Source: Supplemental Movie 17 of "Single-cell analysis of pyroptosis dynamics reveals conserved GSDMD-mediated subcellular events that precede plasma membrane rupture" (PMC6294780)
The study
The authors trigger pyroptosis, a lytic cell death driven by inflammatory caspases and gasdermin D, in primary mouse bone marrow-derived macrophages, and follow single cells by live spinning disk confocal microscopy.

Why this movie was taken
It is part of the tests of plasma membrane permeability during pyroptosis. The medium contains two DNA-binding dyes of different size: ethidium bromide (394 Da, expected red) and Sytox Green (609 Da, green); overlap looks yellow-orange. Their signal reports dye that has entered the cell and bound DNA. Left panel: differential interference contrast. Right panel: merged fluorescence of the same field. The full legend was not available: the stimulus is probably anthrax lethal toxin (LeTx) on macrophages carrying a functional NLRP1b allele, but this is unsure, as is the colour assignment. The clock runs from 00:00 to 01:30 over 91 frames, which fits hours:minutes at 1 min per frame, with zero at the start of imaging. Scale bar probably 10 µm, as in the other movies.

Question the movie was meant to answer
When does each dye enter the cell, how do their timings compare, and what does the cell look like meanwhile?

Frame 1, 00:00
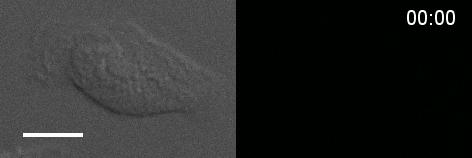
The macrophage still holds its plasma membrane closed to both DNA dyes: ethidium and Sytox Green give no detectable nuclear signal, although both are in the medium. It is firmly attached and spread, a tapered cell some 20-25 µm long if the bar is 10 µm, with a thin ruffled lamella at its broad end and a granular interior, probably vesicles and other organelles. Such a shape needs working adhesions, an actin cortex and ion pumps that balance the osmotic pull of trapped cytoplasmic proteins.

From other work, lethal factor protease cleaves NLRP1b, whose freed C-terminal fragment assembles an inflammasome and activates caspase-1. Caspase-1 cuts gasdermin D, and its N-terminal fragments form pores in the plasma membrane, mostly 10-20 nm wide (PMC10611922). Ions and water then cross, the cell swells, and the membrane may finally rupture.

Each dye brightens strongly on binding nucleic acid, so the nucleus acts as a detector of entry. Both dyes are far smaller than a full gasdermin pore, so a lag between them would not by itself measure pore width. In pyroptotic macrophages, larger DNA dyes have stained more slowly than small ones, and passage through the pore, charge and DNA binding were all left open as reasons (PMC5682879). If the presumed toxin has already started signalling inside, it has not yet produced a leak or swelling that can be seen here.

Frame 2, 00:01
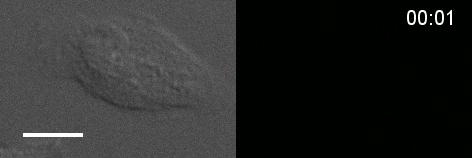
The macrophage still excludes both dyes: its nucleus shows neither ethidium nor Sytox Green signal, so no detectable leak has opened in this first minute. The cell body keeps its volume and granular organelles, with no ballooning or blebs, which argues against large water entry so far.

The thin lamella at the broad end and the drawn-out tip opposite are harder to make out, so the cell looks more compact. The macrophage may be pulling in its edges as its actin and adhesions turn over, which healthy macrophages also do within minutes. A focus change is an equally good explanation, because the whole outline has softened, and the cell's displacement is shared by material at the edge of the field. I would therefore not yet call this the rounding that precedes lysis. Any caspase-1 or gasdermin D activity remains invisible here.

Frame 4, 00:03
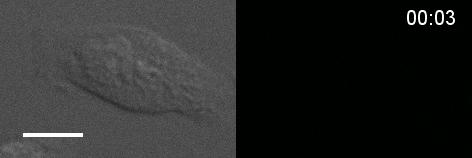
The macrophage remains sealed and alive-looking. Neither ethidium nor Sytox Green marks a nucleus through clock 00:03, so any gasdermin D pores present are too few, or too recent, to admit detectable dye.

The cell's narrow end is drawn out again and faint thin material shows beyond its broad end, so the compact look at 00:01 was not the start of rounding; it was a focus change or a brief edge fluctuation. The margin along one flank bulges slightly at 00:02 and is flatter a minute later. A reversible change like this fits ordinary actin-driven edge remodelling, or focus drift, better than osmotic swelling, which should build up steadily.

The granular interior looks different from minute to minute, probably because organelles are still being moved along microtubules by ATP-driven motors, although focus shifts prevent following single granules. No blebs or ballooning have appeared. Inflammasome signalling may be under way, but nothing here reports it.

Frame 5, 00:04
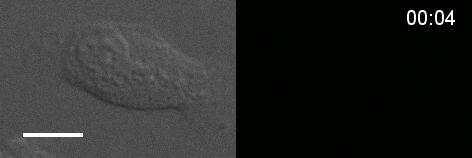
The macrophage still keeps both dyes out at clock 00:04. With neither ethidium nor Sytox Green lighting the nucleus, there is no entry time yet for either dye and nothing to compare.

The cell body has not ballooned or blebbed, so its pumps and channels are probably still balancing water and ions. Inside the broad end, a curved ridge now bounds a rounded area that was less distinct a minute ago. This may be the edge of the nucleus, where dye would later collect, or a membrane fold on the upper surface. Because the neighbouring cell's edge has changed sharpness too, a new focal plane could have revealed the ridge without any rearrangement. The narrow end looks blunter, but it has varied like this before, so I would not call it retraction.

Any inflammasome signalling remains upstream of what these dyes and the cell's shape can report.

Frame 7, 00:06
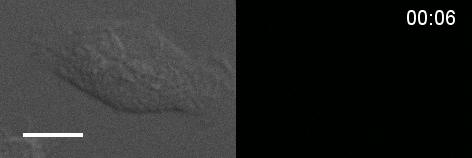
The macrophage stays sealed through clock 00:06, with no ethidium or Sytox Green signal in a nucleus, so neither dye has an entry time yet.

Its shape is moving away from rounding, if anything. The flank margin at the broad end runs straighter at 00:05 and reaches farther out at 00:06, and the narrow end, blunt at 00:04, is drawn out again. This fits a cell that is still attached and extending thin edges, probably by actin polymerization against substrate adhesions. A lower focal plane nearer the glass could also reveal more of the thin margin, and the softened outline at 00:06 leaves that open. Osmotic swelling would be expected to round the cell, and no bleb or balloon appears.

The curved ridge noted at 00:04 persists through both later frames while the granules around it change. It is therefore probably a real structure, either the nuclear border or a surface fold, rather than a passing focus effect.

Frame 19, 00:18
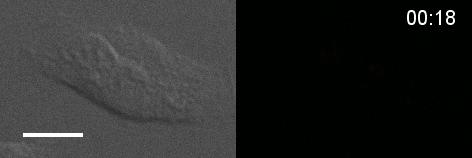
The macrophage may be starting to let in ethidium, while Sytox Green still gives no signal of its own. Very faint ethidium-coloured patches appear over the cell body from about 00:15-00:16. One stays beside the curved ridge through 00:18, when a second shows nearer the narrow end. Recurrence in one place inside the cell argues for real signal, but it is barely above background, so this is a provisional onset.

If real, the trace could mean a few gasdermin D pores, with ethidium binding nucleic acid. Slow ethidium uptake through an intact membrane or autofluorescent lysosomes could look the same. The patches do not outline a nucleus, and Sytox Green could be present below detection.

The cell remains attached and elongated, without blebs or ballooning. Its ridge and granules stand out more clearly by 00:17-00:18, but sharpness varies minute to minute, so focus may explain this. Any leak is therefore too small, or too well compensated by ion pumping, to cause visible swelling.

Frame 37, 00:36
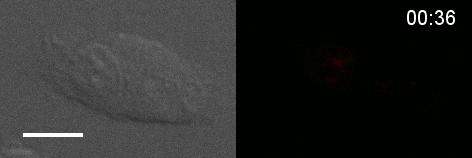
The macrophage now holds ethidium-coloured signal clearly above background, while Sytox Green still gives none of its own. This strengthens the provisional onset at 00:15-00:16. The signal over the broad end rises about fourfold between 00:18 and 00:26, then stays nearly level until 00:35 and climbs again at 00:36. At 00:36 it overlies an oval outline enclosing two brighter bodies, probably the nucleus with nucleoli. Ethidium also binds RNA, so nucleoli could explain its patchiness. The weaker patches toward the narrow end vary from minute to minute and could be cytoplasmic RNA, mitochondrial nucleic acid or autofluorescent lysosomes.

The slow, dim rise fits a small leak or ethidium crossing through transport channels or an intact membrane. An open gasdermin pore should admit both dyes, so either Sytox Green is below detection or this route is more selective.

The cell remains attached and elongated, without sustained ballooning. Thin folds beyond its upper flank at 00:33-00:34 and a rounded projection at its broad end at 00:35 are probably ruffles and a brief bleb. At 00:36 the interior is the smoothest so far while the nuclear border is clearer than before. A deeper focal plane could do this, but so could water entering and spreading the granules apart.

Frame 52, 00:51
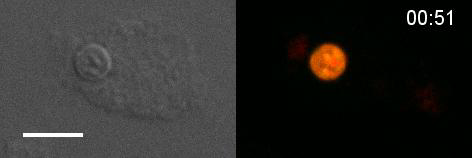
The macrophage has lost its barrier to both dyes. Nuclear ethidium jumps about sixfold between 00:36 and 00:37 and is near its plateau by 00:41. Sytox Green first rises above background at about 00:40-00:41 and is still climbing at 00:51. Gasdermin D pores are the probable route. The lag of 3-4 min could reflect slower passage, charge or DNA binding, as suggested for larger dyes in other pyroptotic macrophages (PMC5682879), or competition with ethidium and energy transfer to it.

The cell stops moving in that same minute. Its granules, rearranged every minute until 00:36, hold one recognizable pattern from 00:37, probably because transport fails as ATP and ions are lost. The margin is finely scalloped at 00:37-00:38. Between 00:38 and 00:40 the interior shifts once more and one flank moves outward about 2.5 µm, which fits brief swelling or collapse into a flatter, wider body. Contrast then falls, probably as soluble contents leave, and the footprint stays put.

The oval nucleus of 00:36 is a round disc about 6.5 µm wide at 00:37 and 6.0 µm by 00:42, with DNA still confined. Two extranuclear patches, beside the nucleus and toward the narrow end, gain ethidium together with it, so they probably hold RNA or mitochondrial nucleic acid that the leak has made accessible.

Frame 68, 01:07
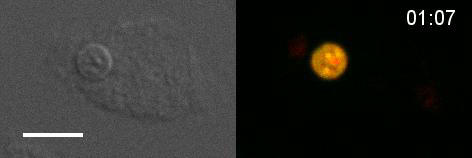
The dead macrophage's nucleus is now near a dye-binding steady state. Its signal keeps shifting toward Sytox Green, with most of the change complete by 01:01 and only a slight drift to 01:07. Over the same time nuclear ethidium weakens by about 5%. The late shift may therefore reflect some Sytox Green displacing ethidium from DNA, perhaps with bleaching, as well as continued entry, so it cannot be read as a simple uptake curve.

The nucleus stays round and about the same size, and its internal pattern is stable. Bright foci probably mark compact heterochromatin, which mouse nuclei gather into chromocentres. One spot keeps proportionally more ethidium and may be an RNA-rich nucleolus. DNA remains confined, with no visible spread into the cell remnant.

The flattened, low-contrast body holds its outline, so the attached remnant has not detached or re-swelled. The two ethidium-positive patches outside the nucleus fade by roughly a quarter, more than the nucleus does, and gain no visible Sytox Green. Because they brightened when the membrane opened, they are more likely dye bound to RNA or mitochondrial nucleic acid than autofluorescence. Ethidium does stain RNA-containing mitochondrial granules that a more DNA-selective dye misses in other cells (PMC10356818). Their fading may mean that RNA is being degraded or lost.

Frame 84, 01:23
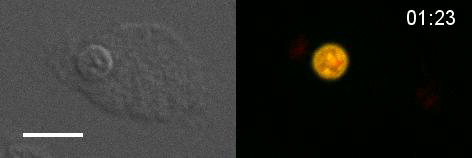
The dead macrophage has reached a plateau. Its nuclear signal shifts slightly further toward Sytox Green by 01:17 and then holds through 01:23, so dye binding is probably close to equilibrium. With no visible resealing or new leak, this phase adds nothing about the order of dye entry, which was settled before 00:51.

The nucleus keeps its round border and size. The same bright foci and ethidium-richer spot persist, though the spot now contrasts less with its surroundings. A pattern this stable suggests that the chromatin is held in place, probably by the lamina and DNA compaction, and no DNA spreads into the remnant.

The cell body remains flat and attached. A thin arc along its upper flank is clearer in most later frames, probably the edge of the remaining membrane and cortex; because its visibility varies with focus, it is not evidence of re-swelling. Small displacements of the nucleus are shared by the faint patches outside it, so they are field drift rather than nuclear movement.

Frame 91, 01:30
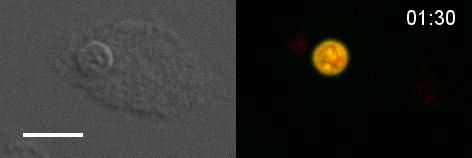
The dead macrophage does not visibly change through clock 01:30. Its nucleus keeps the same ethidium-to-Sytox Green balance within a few percent, and the same round border and size, so both dyes have probably stayed near binding equilibrium with the DNA since about 01:17. The bright chromatin foci and the ethidium-richer spot keep their relative places, varying only as much as focus would explain. DNA stays confined to the nucleus, and the flat remnant neither detaches nor re-swells. With the barrier gone, the cell can no longer hold an osmotic gradient that would draw water in, which fits this stable end state.

For this one cell, then, strong ethidium signal came first, at 00:37, and Sytox Green followed from about 00:40-00:41, building up over more than 20 min. That is an order of detectable binding in a merged signal. It does not by itself show that the pore admitted the smaller dye earlier, since affinity, competition for DNA and display sensitivity could give the same lag.

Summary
In pyroptosis, caspase-1 probably frees the gasdermin D N-terminus, whose pores end the plasma membrane's control of ions, water and small molecules. Neither step is imaged here; the DNA dyes report only the lost barrier. Until about 00:15 the macrophage excluded both dyes while attached, granular and remodelling its edges. A very faint ethidium-coloured signal then appeared and strengthened up to about 00:26, without sustained ballooning. The main leak opened between 00:36 and 00:37: nuclear ethidium rose about sixfold in one minute and neared its plateau by 00:41. In the same minute the organelles stopped rearranging and the nucleus became round; the margin turned scalloped, and over the next 2-3 min the cell widened and then lost contrast. Sytox Green emerged at about 00:40-00:41 and reached half its final level near 00:47; the balance shifted toward it until about 01:17. The nucleus compacted to a disc just under 6 µm wide, DNA stayed confined and the footprint stayed attached through 01:30. The final plateau suggests dye-binding equilibrium, with no osmotic gradient left to swell the cell.

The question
Partly answered. Ethidium clearly comes first: its main rise starts at 00:37, and Sytox Green becomes detectable about 3-4 min later. Ethidium reaches half its plateau at about 00:38-00:39, some 8 min before Sytox Green reaches half its final level. The cell is attached and unballooned to 00:36, and afterwards a motionless, wider, flat remnant with a condensed nucleus. The order of signals is clear, but the order of entry is not. Both dyes should fit a full gasdermin pore. Larger dyes also stained pyroptotic macrophages more slowly in other work, with pore size, charge and DNA binding left open (PMC5682879), and competition, energy transfer to ethidium or display settings could add to the delay. Separate channels, more cells and calibrated dyes are needed. Stimulus and dye colours are also inferred.

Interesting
1. Cell motion stops in the minute ethidium floods in. Organelle patterns are unrelated from one minute to the next before 00:37 and almost fixed afterwards, apart from one rearrangement at 00:38-00:40. Pyroptotic macrophages in other work also stop moving right after dye entry (PMC5682879). Loss of ATP and ion gradients is a likely but unseen cause. Fairly sure of the timing. Test: image an ATP sensor and a mitochondrial potential dye with ethidium, every few seconds.

2. The nucleus shrinks after permeabilization, from about 6.5 µm at 00:37 to 6.0 µm at 00:42 and 5.8 µm later. Ion changes or calcium entry could compact chromatin, though a single optical plane could exaggerate the change. Moderately sure. Test: label histone H2B and the lamina in three dimensions, and vary external ions and calcium.

3. Ethidium marks material outside the nucleus that Sytox Green does not. Two patches light up together with the nucleus at 00:37 and fade by about half by the end, whereas nuclear ethidium barely changes. RNA or mitochondrial nucleic acid would fit; autofluorescence is less likely. An ethidium-richer nuclear spot, present throughout, may likewise be an RNA-rich nucleolus. The patches and spot are fairly certain, their identity a guess. Test: RNase treatment, fibrillarin and mitochondrial labels, single-dye controls.

4. Weak ethidium signal precedes the main leak by about 20 min. It could reflect few pores counteracted by membrane repair, transporter uptake or autofluorescence. Low confidence. Test: image without dye, and compare gasdermin D-deficient and unstimulated cells.

